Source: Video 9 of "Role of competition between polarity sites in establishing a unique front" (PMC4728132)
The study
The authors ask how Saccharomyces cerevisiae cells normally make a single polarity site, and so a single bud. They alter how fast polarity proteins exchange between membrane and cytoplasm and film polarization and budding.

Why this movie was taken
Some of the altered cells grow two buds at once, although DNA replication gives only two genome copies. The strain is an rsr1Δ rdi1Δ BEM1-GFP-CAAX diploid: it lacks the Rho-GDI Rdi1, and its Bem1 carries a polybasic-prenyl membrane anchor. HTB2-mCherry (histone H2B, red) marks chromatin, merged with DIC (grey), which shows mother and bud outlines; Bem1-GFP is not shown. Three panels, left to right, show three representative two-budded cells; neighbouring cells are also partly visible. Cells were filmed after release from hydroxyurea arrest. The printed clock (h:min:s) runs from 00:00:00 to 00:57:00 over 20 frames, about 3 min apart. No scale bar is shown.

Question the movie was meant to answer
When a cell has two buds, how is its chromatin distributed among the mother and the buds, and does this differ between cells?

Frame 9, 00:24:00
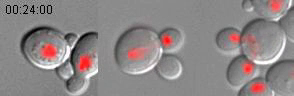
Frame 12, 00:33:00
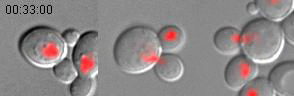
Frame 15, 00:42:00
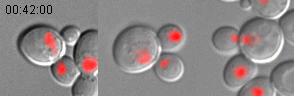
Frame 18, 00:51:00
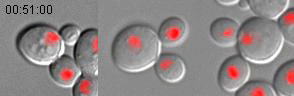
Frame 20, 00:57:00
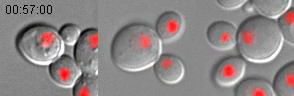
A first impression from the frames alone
The mobile fragment differs between the two cells, so the split may leave the spindle pole in the mother in one and in the bud in the other. After the chromatin link is lost, the two pieces of the apparently divided set behave differently. In the middle cell the mother's piece crosses to her upper side by 00:51:00 and then drifts back, while the lower-bud piece moves little. In the right-hand cell the bud's piece moves from the neck into the bud interior by 00:51:00, while the mother's piece stays near the neck. One anaphase set should carry one spindle pole body, so a set cut in two should leave one piece without a pole, and that piece would lack normal microtubule-driven movement. Inference: the mother's piece keeps the pole in the middle cell and the bud's piece keeps it in the right-hand cell. The place of the cut relative to the pole may therefore decide which compartment gets a nucleus able to divide again.

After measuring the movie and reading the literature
Split yeast nuclei drift differently in two cells
In two of two yeast cells where mother and bud split one chromosome set, one piece stayed quieter than the other, in the bud in one cell and in the mother in the other, but without a spindle pole marker this does not show which piece kept the pole.

No pole or microtubule was imaged, so the central claim, which piece kept the spindle pole, cannot be tested here. What can be tested is how the pieces moved, in two cells.

In each of these cells one chromosome set goes whole into one bud and the other is divided between mother and second bud. The two pieces together give about 1.1 times the signal of the intact sister set, roughly 60:40 in favour of the mother (display intensities, approximate). The chromatin link disappears between frames 14 and 15 in the middle cell and between 15 and 16 in the right cell.

The pieces then move unequally in 2 of 2 cells. In the middle cell the mother's piece moves 7.5 px per frame, crossing to her upper side and turning back, and the bud's piece 1.7 px. In the right cell the bud's piece moves inward, 2.7 px per frame and 6.7 px net, and the mother's piece moves 2.1 px per frame and 2.0 px net. The contrast between the mother pieces survives outline jitter and threshold changes. The mother's right-hand piece does not simply stay at the neck: its distance grows from 6.5 to 11.3 px.

Unsplit nuclei in the same movie serve as controls. Just after entering a bud, three of them move 5.6-8.2 px net. The right bud piece falls in that range. The middle bud piece, at 2.6 px, falls below all three, which counts against my reading that the motion is ordinary. So does the right mother's piece, much quieter than the single post-anaphase mother nucleus available (7.0 px). Each cell therefore has one quiet piece, as the reader's idea predicts. But the bud step sizes overlap within outline error, and unsplit nuclei in mothers can also be quiet before anaphase (3 of 3 and 1 of 9 four-step windows), although they are then held near the neck. Tethering, small size or recoil would look the same. The order of entry suggests the pole led into the bud in both cells, but the right bud's share later falls from 0.57 to 0.27.

The paper reports the split and calls the one-pole puzzle unexplained. Its strips end at or before the break, and I found no account of later motion. The nearest opened work shows chromatin and poles shuttling through the neck of arrested single-bud cells (PMC5365125).

Judgement: real unequal motion in two cells; ordinary motion and recoil are most likely (about 55%), the reader's pole reading remains possible (about 20%). A film of Spc42 with histone would decide.

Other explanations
1. The reader's reading (about 20-25%): pole in the mother in the middle cell, in the bud in the right cell. For: in 2 of 2 cells the quiet piece is quieter than its controls and the mobile piece matches them. Against: differences in buds are within 1 px outline jitter for step size; one mother control; no pole or microtubule marker; a smaller piece or residual tether would also be quiet.

2. Pole in the bud in both cells (about 15%). For: in 2 of 2 cells a chromatin tip led into the bud. Against: the middle mother piece makes a 12.6 px step after the cut; the right bud share falls from 0.57 in frame 9 to 0.27 in frame 13 before ending at 0.39.

3. Both pieces carry a pole, or poles are extra (about 5-10%). For: all 4 pieces persist as compact masses. Against: the split pieces sum to about one set (1.10-1.11x). No direct test.

4. Measurement artefact for the contrast between the two mother pieces (below 5%): it survives outline jitter and thresholds, and all successive frames differ. Motion out of the plane cannot be measured.

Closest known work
Nearest opened: PMC5365125. Cdc20-depleted single-bud cells with the nuclear envelope across the neck; chromatin, spindle and poles (Htb2-mRFP, Tub1-GFP, Spc42-CFP) move repeatedly between mother and bud, with tails and partial transits. Same: one nucleus drawn across a neck and back. Differs: metaphase-like arrest, one bud, no permanent split. Left as new: unequal motion of the two pieces after a set is cut, in two cells, with no cause shown.

PMC4728132 (opened): same cells; reports the split and leaves the pole question open; nothing found on later motion.

PMC2958848 (opened): tracked the bud-directed pole; tubulin mutations cut pre-anaphase nuclear oscillation by about half. Supports the premise that microtubules drive nuclear motion; intact nuclei only.

PMC2953530 (opened): fission yeast nuclear fission without spindle microtubules; 98% of DNA masses had at least one pole, a warning that separate masses may each own one.

PMC10269544 (opened): multibudded ptc1 cells whose mother and daughters each have a nucleus; successive, not simultaneous, buds.

PMC1913206 (search listing only). Freisinger et al. 2013, cited by the source for two-budded rdi1 cells, was not found in my searches and not read.

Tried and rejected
Not possible here: pole or microtubule localisation, microtubule loss, following pieces into the next cycle. Bud-piece mobility against same-frame unsplit bud nuclei: step ranges overlap under jitter, but the middle bud piece is lowest at all thresholds. Time-matched unsplit bud nuclei, run for this revision: the right bud piece matches and the middle bud piece falls below all 3, which removes my earlier statement that bud pieces move just like unsplit nuclei. Outline or threshold error as the cause of the mother-piece contrast: rejected. Leading tip and share history as a pole clue: ambiguous. Videos 7 and 8: no chromatin channel.

